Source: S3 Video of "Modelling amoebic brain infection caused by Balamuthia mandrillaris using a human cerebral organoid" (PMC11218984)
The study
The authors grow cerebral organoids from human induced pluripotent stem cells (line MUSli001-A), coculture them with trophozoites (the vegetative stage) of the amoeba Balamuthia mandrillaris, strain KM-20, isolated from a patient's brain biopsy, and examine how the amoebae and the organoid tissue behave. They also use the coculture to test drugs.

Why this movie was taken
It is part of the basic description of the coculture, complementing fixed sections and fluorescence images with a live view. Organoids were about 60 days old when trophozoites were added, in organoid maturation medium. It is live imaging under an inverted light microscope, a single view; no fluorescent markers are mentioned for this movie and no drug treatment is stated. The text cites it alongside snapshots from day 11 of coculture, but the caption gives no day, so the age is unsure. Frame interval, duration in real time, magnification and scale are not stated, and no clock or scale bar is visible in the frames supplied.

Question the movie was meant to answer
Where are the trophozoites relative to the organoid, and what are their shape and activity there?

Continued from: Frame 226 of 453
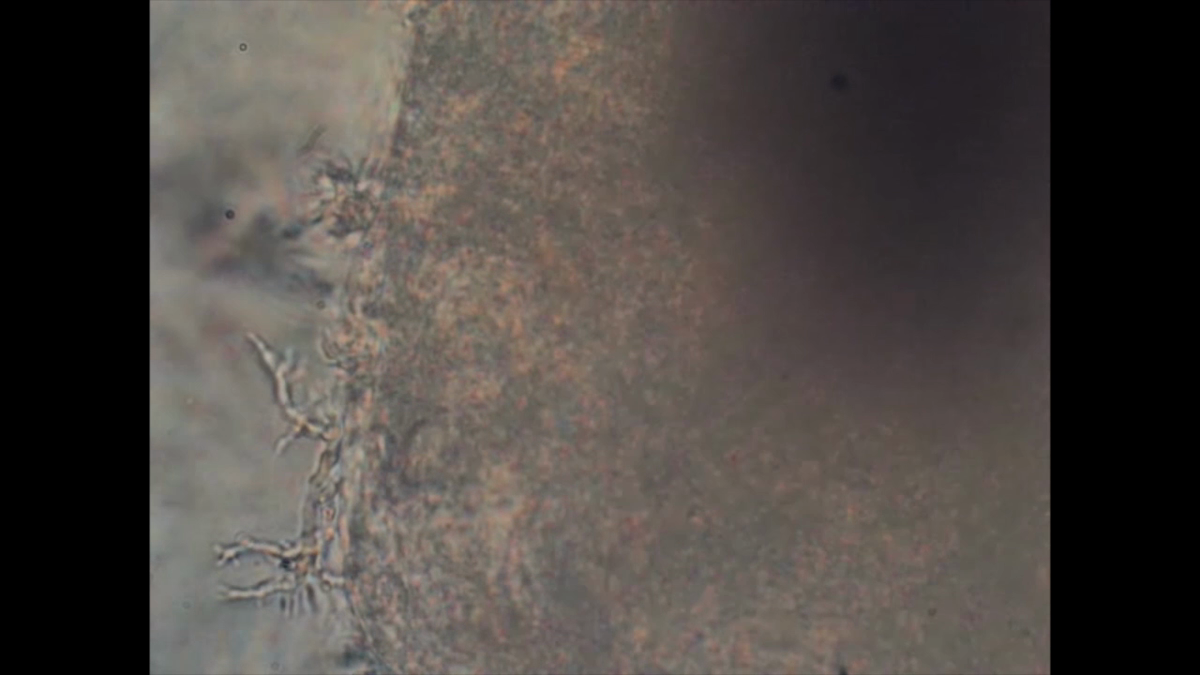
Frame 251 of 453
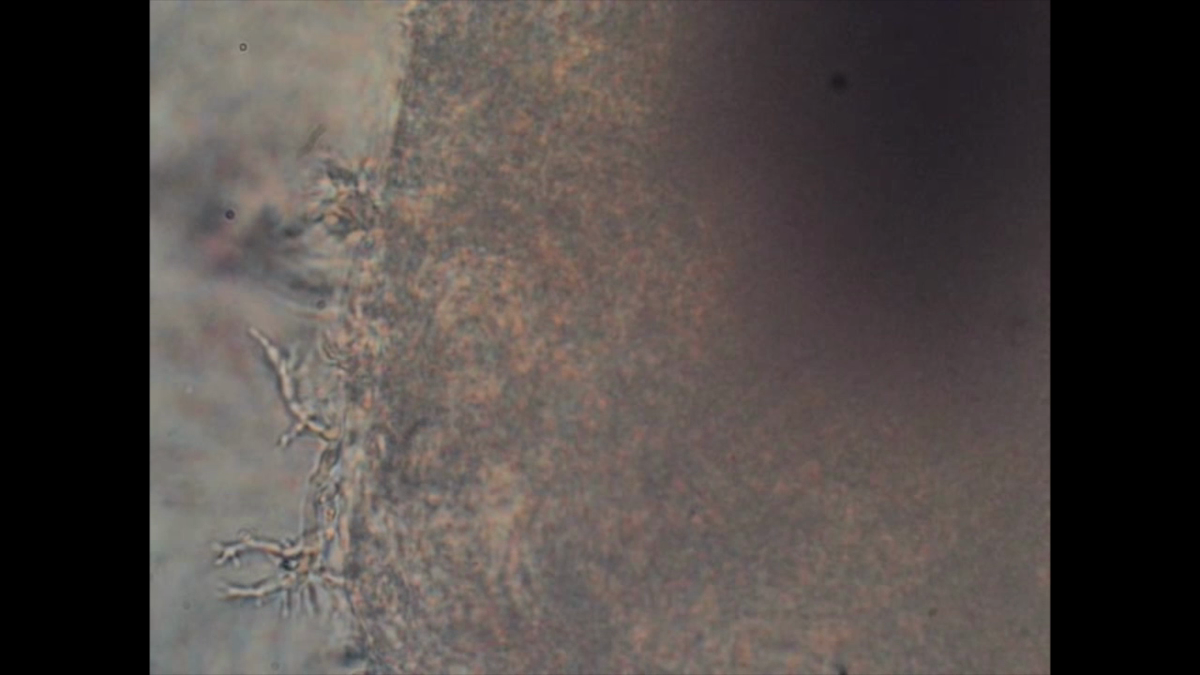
The granular cluster on the organoid border stays active, while the two branched trophozoites mostly hold their positions. The cluster's fringe of short projections becomes less spiky over the interval and its body reads as more compact, so some projections were probably drawn back by cortical contraction or tilted out of focus. Its dark-ended process persists.

Beside it, a blurred mass out in the medium develops a clearer fan of streaks toward the tissue, and its lower edge gradually firms into a curved outline. This could be one or more amoebae at another depth spreading pseudopodia toward the surface, but matrix strands or a clump of debris would look similar, so I leave its identity open.

The upper trophozoite's outer arm loses some of its kink and keeps its steep angle, with its side branch fainter, so the earlier pivot has largely settled. The star-shaped cell keeps its arms and tissue contact. Neither cell travels, and I see no entry or ingestion.

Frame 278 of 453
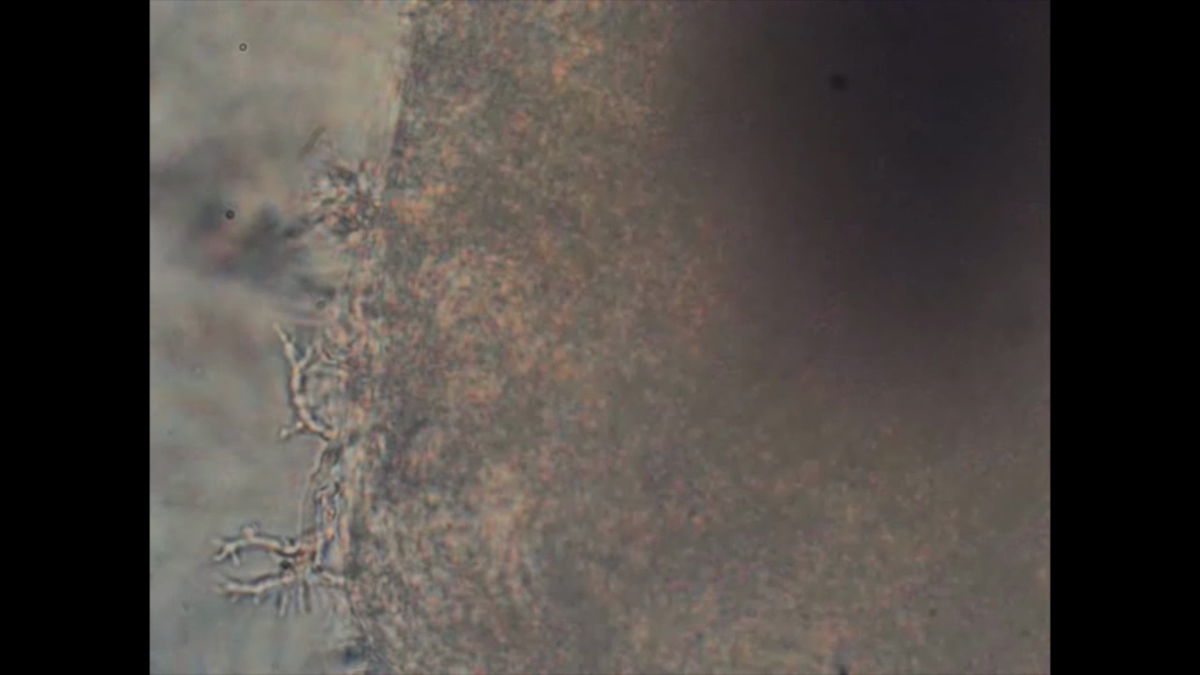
The upper trophozoite folds its outer pseudopodium in toward the organoid while its base stays anchored. The tip creeps tissue-ward at first, then swings faster in the second half, and the arm ends up nearly parallel to the border and bowed. My earlier view that its pivot had settled was wrong; it had only paused. Side branches now stand out on the arm's tissue-facing side, and at least one appears to span the gap to the margin. The cell has probably made new side contacts and is pulling on them by cortical contraction, bringing more of its surface near the tissue. However, the branch may simply overlap the border at another depth, so contact is unproven.

The star-shaped cell keeps its arms and foothold but edits their surface: a knob swells on the back of its upper arm and a short finger lengthens beneath it. The granular cluster stays compact. The blurred mass in the medium loses its firm lower edge again, which weakens the case for spreading pseudopodia there. I see no ingestion or clear breach of the organoid.

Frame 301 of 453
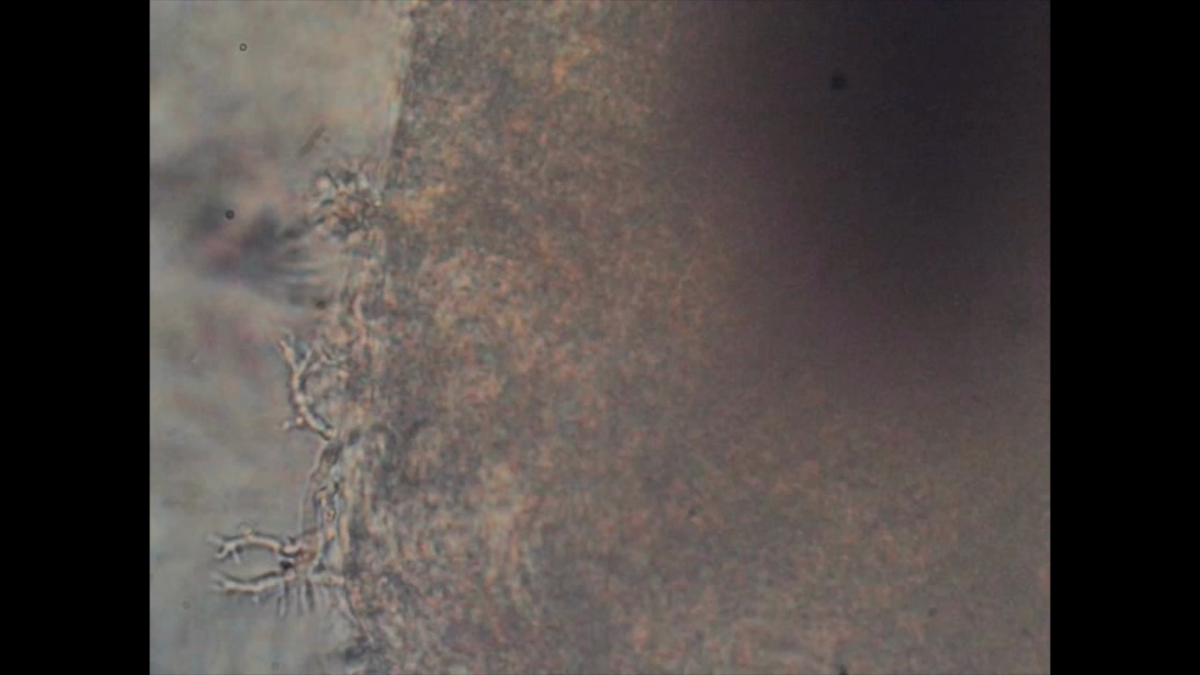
The upper trophozoite slows its inward fold and mostly holds the bowed posture, with its outer pseudopodium still running almost parallel to the organoid surface. Its tip draws back slightly toward the anchored base, and the arm's end becomes more clearly forked, so cortical contraction is probably taking up a little length without collapsing the arm. The side branch that seemed to span the gap to the tissue becomes less continuous toward the end. It may have let go, thinned or tilted out of focus, which weakens my earlier suggestion that the cell was pulling on a new contact there.

The star-shaped cell keeps its two main arms and foothold, with only minor changes in its fine fingers. The granular cluster holds its place. In the second half, the streaks between the blurred mass and the border rearrange and strengthen while the tissue grain changes little. A shared focus shift therefore explains little of it, and something there has probably moved, though its identity stays open. The organoid border shows no clear breach or ingestion.

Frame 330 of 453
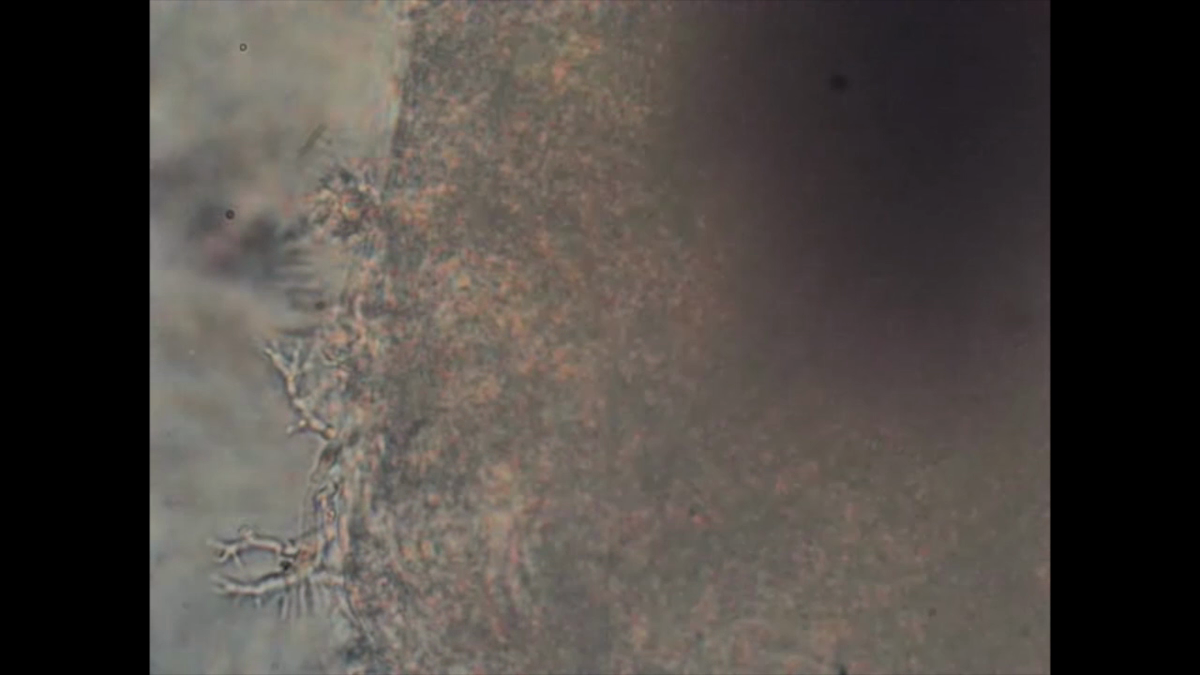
The upper trophozoite partly reverses its fold, swinging its outer pseudopodium back away from the organoid while its base keeps the same foothold. The tip moves outward most at the start and then creeps, and the branches near the end open into a clearer V. Contraction on the tissue-facing side has probably relaxed, or a side attachment has let go, allowing the arm to spread into the medium again. On flat cultures of human neuroblastoma cells, attached trophozoites likewise anchor while their pseudopods twist, lengthen and shorten (PMC9235117). A steady base beneath a tip that swings both ways looks more like probing than committed movement into tissue, although the cause of the reversal is not visible.

The granular cluster looks rounder late on, with a pale centre and a fine fringe. The tissue beside it stays equally sharp, so its amoebae have probably rearranged, but a rounder outline does not show encystment. A dark streak appears near the upper cell's tip; it is too blurred to identify.

The star-shaped cell holds its arms and foothold, and I see no ingestion or clear breach of the organoid border.

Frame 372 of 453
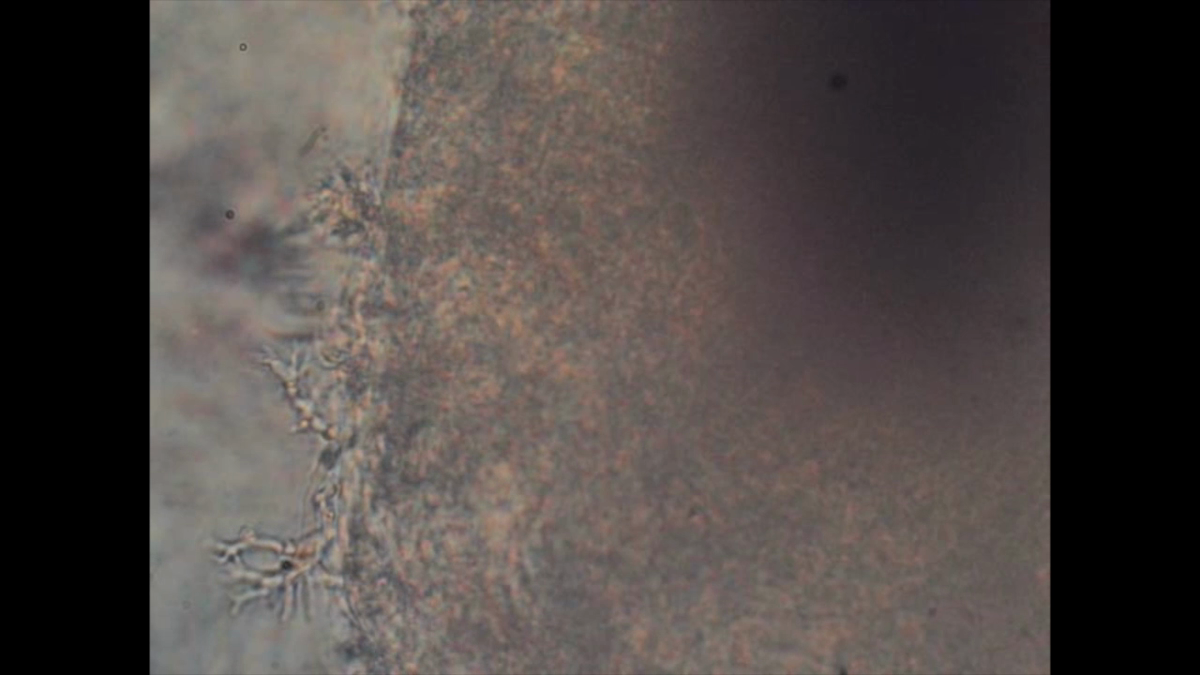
The star-shaped trophozoite, whose main arms have long kept their layout, now remodels its lower outer pseudopodium while keeping its foothold on the organoid. Early on, a bright strand firms up between the arm's root and the tissue edge. Then, at about frame 361, the outer half of the thick, nearly straight arm loses its outline in one step and a short forked branch, angled away from the partner arm, stands out beneath it. By the end a finger from the upper arm almost meets the lower one, and the hanging fingers resolve into fewer, longer ones. Cytoplasm has probably drained from the old tip as actin assembly favoured side branches. The granule, the upper arm and the tissue grain stay sharp, so a general focus shift is a poor explanation, though local tilt could contribute.

The upper trophozoite continues the outward opening: its V-shaped end gains a fan of fine fingers reaching slightly farther into the medium, while the trunk behind looks thinner and more beaded. This supports probing from a fixed base.

The granular cluster's outline becomes more irregular, weakening my earlier suggestion that its amoebae were drawing together. I see no ingestion or clear breach of the organoid.

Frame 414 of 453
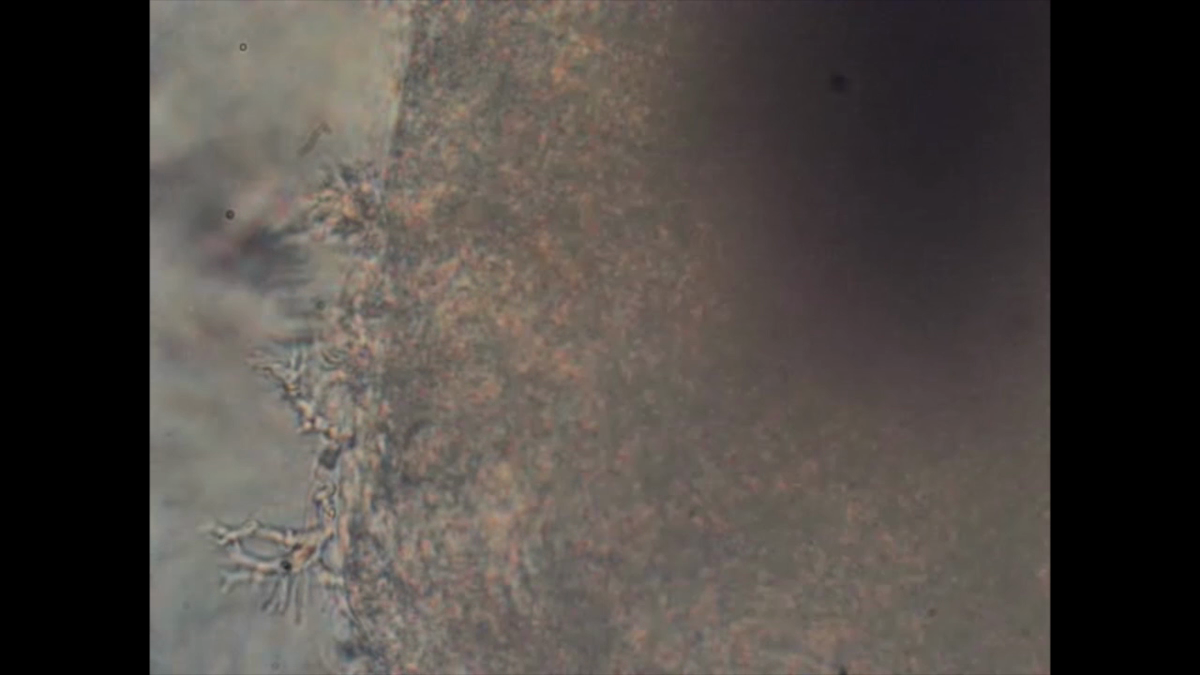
The star-shaped trophozoite keeps reshaping its two outer pseudopodia around a fixed foothold. Its upper arm straightens, flattens the knob on its back and creeps a little farther into the medium. The finger beneath it joins the near side of the lower arm, so the two arms now appear to enclose a loop. The down-angled forked branch stays out below, and the hanging fingers shift and lengthen unevenly. Two arms of one cell could meet and merge like this, although an overlap at different depths would look the same. The branch has now lasted through the whole interval, so it looks like an established arm, and actin assembly is probably still extending the upper tip.

The upper trophozoite keeps the same beaded trunk and base. Its terminal fan edges slightly outward and carries several fine fingers, extending the earlier probing trend only modestly.

The dark body and the ring-like body between the two cells stay put, with no sign of uptake. The granular cluster also remains on the margin. Activity is still at the organoid's surface, with no visible ingestion or clear breach.

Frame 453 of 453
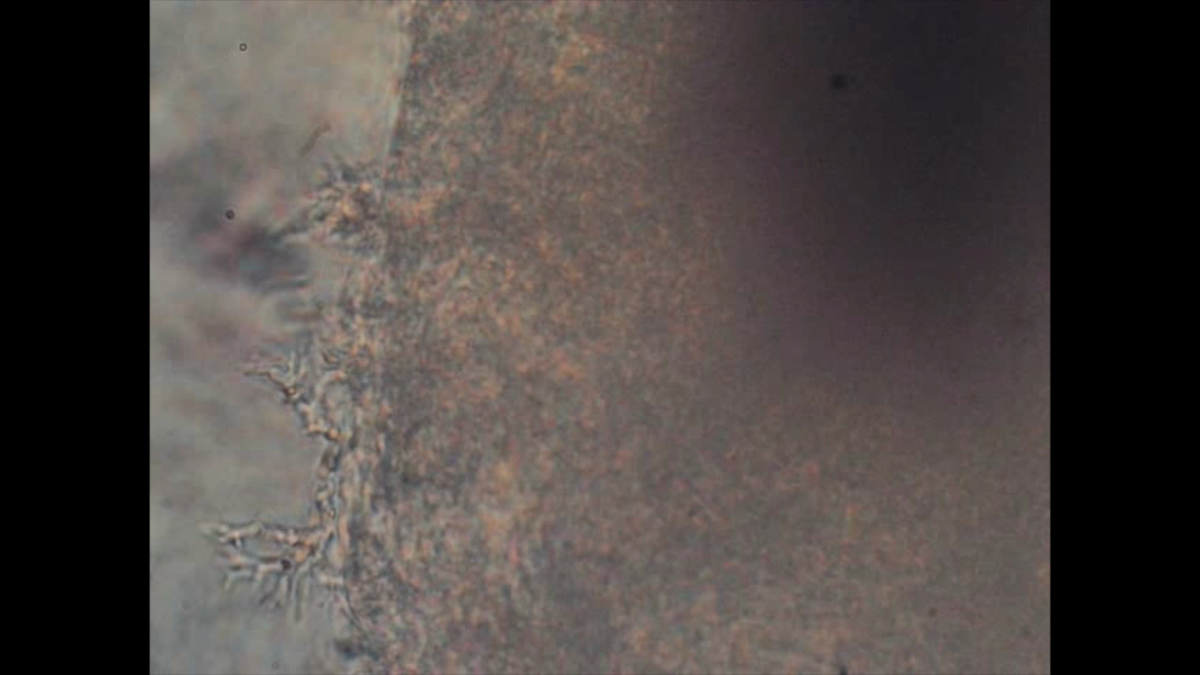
The two trophozoites end the movie as they spent most of it, anchored on the organoid border with only their outer pseudopodia changing, and this is among their quietest stretches. The star-shaped cell keeps its closed loop and forked lower branch, and its hanging fingers end up slightly more splayed. About two-thirds of the way through, at about frame 437, the upper amoeba's terminal fan settles into fewer, more spread fingers, and the short processes at its base draw together. Local actin turnover could do this; the tissue grain stays equally sharp, so refocusing is unlikely to be the cause.

Across the movie, arms extended, swung, forked and withdrew around persistent footholds, which supports living trophozoites probing from the surface rather than encysted cells or rigid neurites. The border stays continuous, and I saw no ingestion or clear entry. The opaque interior and unknown real time leave deeper amoebae, or slower invasion, untested.

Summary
*Balamuthia* trophozoites use the organoid's surface as a foothold and remodel branching pseudopodia around it, probably by local actin assembly and cortical contraction. Real time is unknown, so I give frame numbers. From frame 1 the upper branched cell swings its outer arm along the border. The view refocuses twice, near frames 27 and 49: a long, sharp trunk becomes a faint band, and a star-shaped cell at another depth comes into focus. After that the tissue grain stays steady, so later changes are mostly the cells' own. The upper cell steepens its arm in one step near 72, withdraws fingers by 146, forks and lengthens the arm by 172–204, pivots it by 226, folds it toward the tissue by 278–301, then swings it out again from 305. The star-shaped cell reorganises its hanging fingers by 146 and its centre near 174. Between 337 and 414 it rebuilds its lower arm into a lasting forked branch, and its two arms appear to close a loop. A granular cluster farther along shows changing projections. Both branched cells keep nearly the same bases. The organoid border stays continuous, and no ingestion, entry or tissue loss is visible.

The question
The movie answers this partly. The visible trophozoites sit on the organoid's outer margin, with much of their branching reaching into the medium (frames 1, 81, 204, 301, 453). They are elongated and branched, with forked, finger-like pseudopodia, and do not look like rounded cysts. They are active without travelling: arms extend, swing, fork and withdraw around fixed bases, most clearly between frames 200 and 226 and again from 251 to 330 for the upper cell, and between 337 and 414 for the star-shaped one. Position and activity at the surface are therefore clear. In other work on neurospheroids, trophozoites that invaded had lost their projections, while those outside kept them (PMC9312303), so the branched form here fits cells that have not entered. Speed cannot be stated, cell boundaries are uncertain, and the opaque, unlabelled interior leaves invasion untested. One view cannot show how typical this is, although the paper's labelled three-dimensional view also shows many amoebae scattered over and around the organoid.

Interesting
1. The bases stay put while the arms swing both inward and outward (frames 204, 301, 453). Anchoring with moving pseudopods is also reported on cultured neuroblastoma cells (PMC9235117). I am fairly sure of the pattern, not the cause. Timed imaging with labelled actin and matrix, plus adhesion or actin inhibitors, would test it.

2. The two branched bodies may be connected. The trunk between them at frame 1 persists, out of focus, after frame 49, and faint strands still run along that line at 204 and 301. They could be one extended trophozoite, two touching cells, or cells overlying tissue fibres; the different depths make a single cell less secure. Confidence is low. Membrane and nuclear labels in three dimensions, with photobleaching of a cytoplasmic marker, would separate these.

3. The upper and star-shaped cells remodel at different times (frames 72, 174, 269, 361). After the refocusing, their activity from frame to frame is essentially uncorrelated (r about −0.1). If separate, they may follow local contacts rather than a shared cue. Confidence is moderate, with only two cells. Tracking many labelled cells, with and without organoid-conditioned medium, would test this.

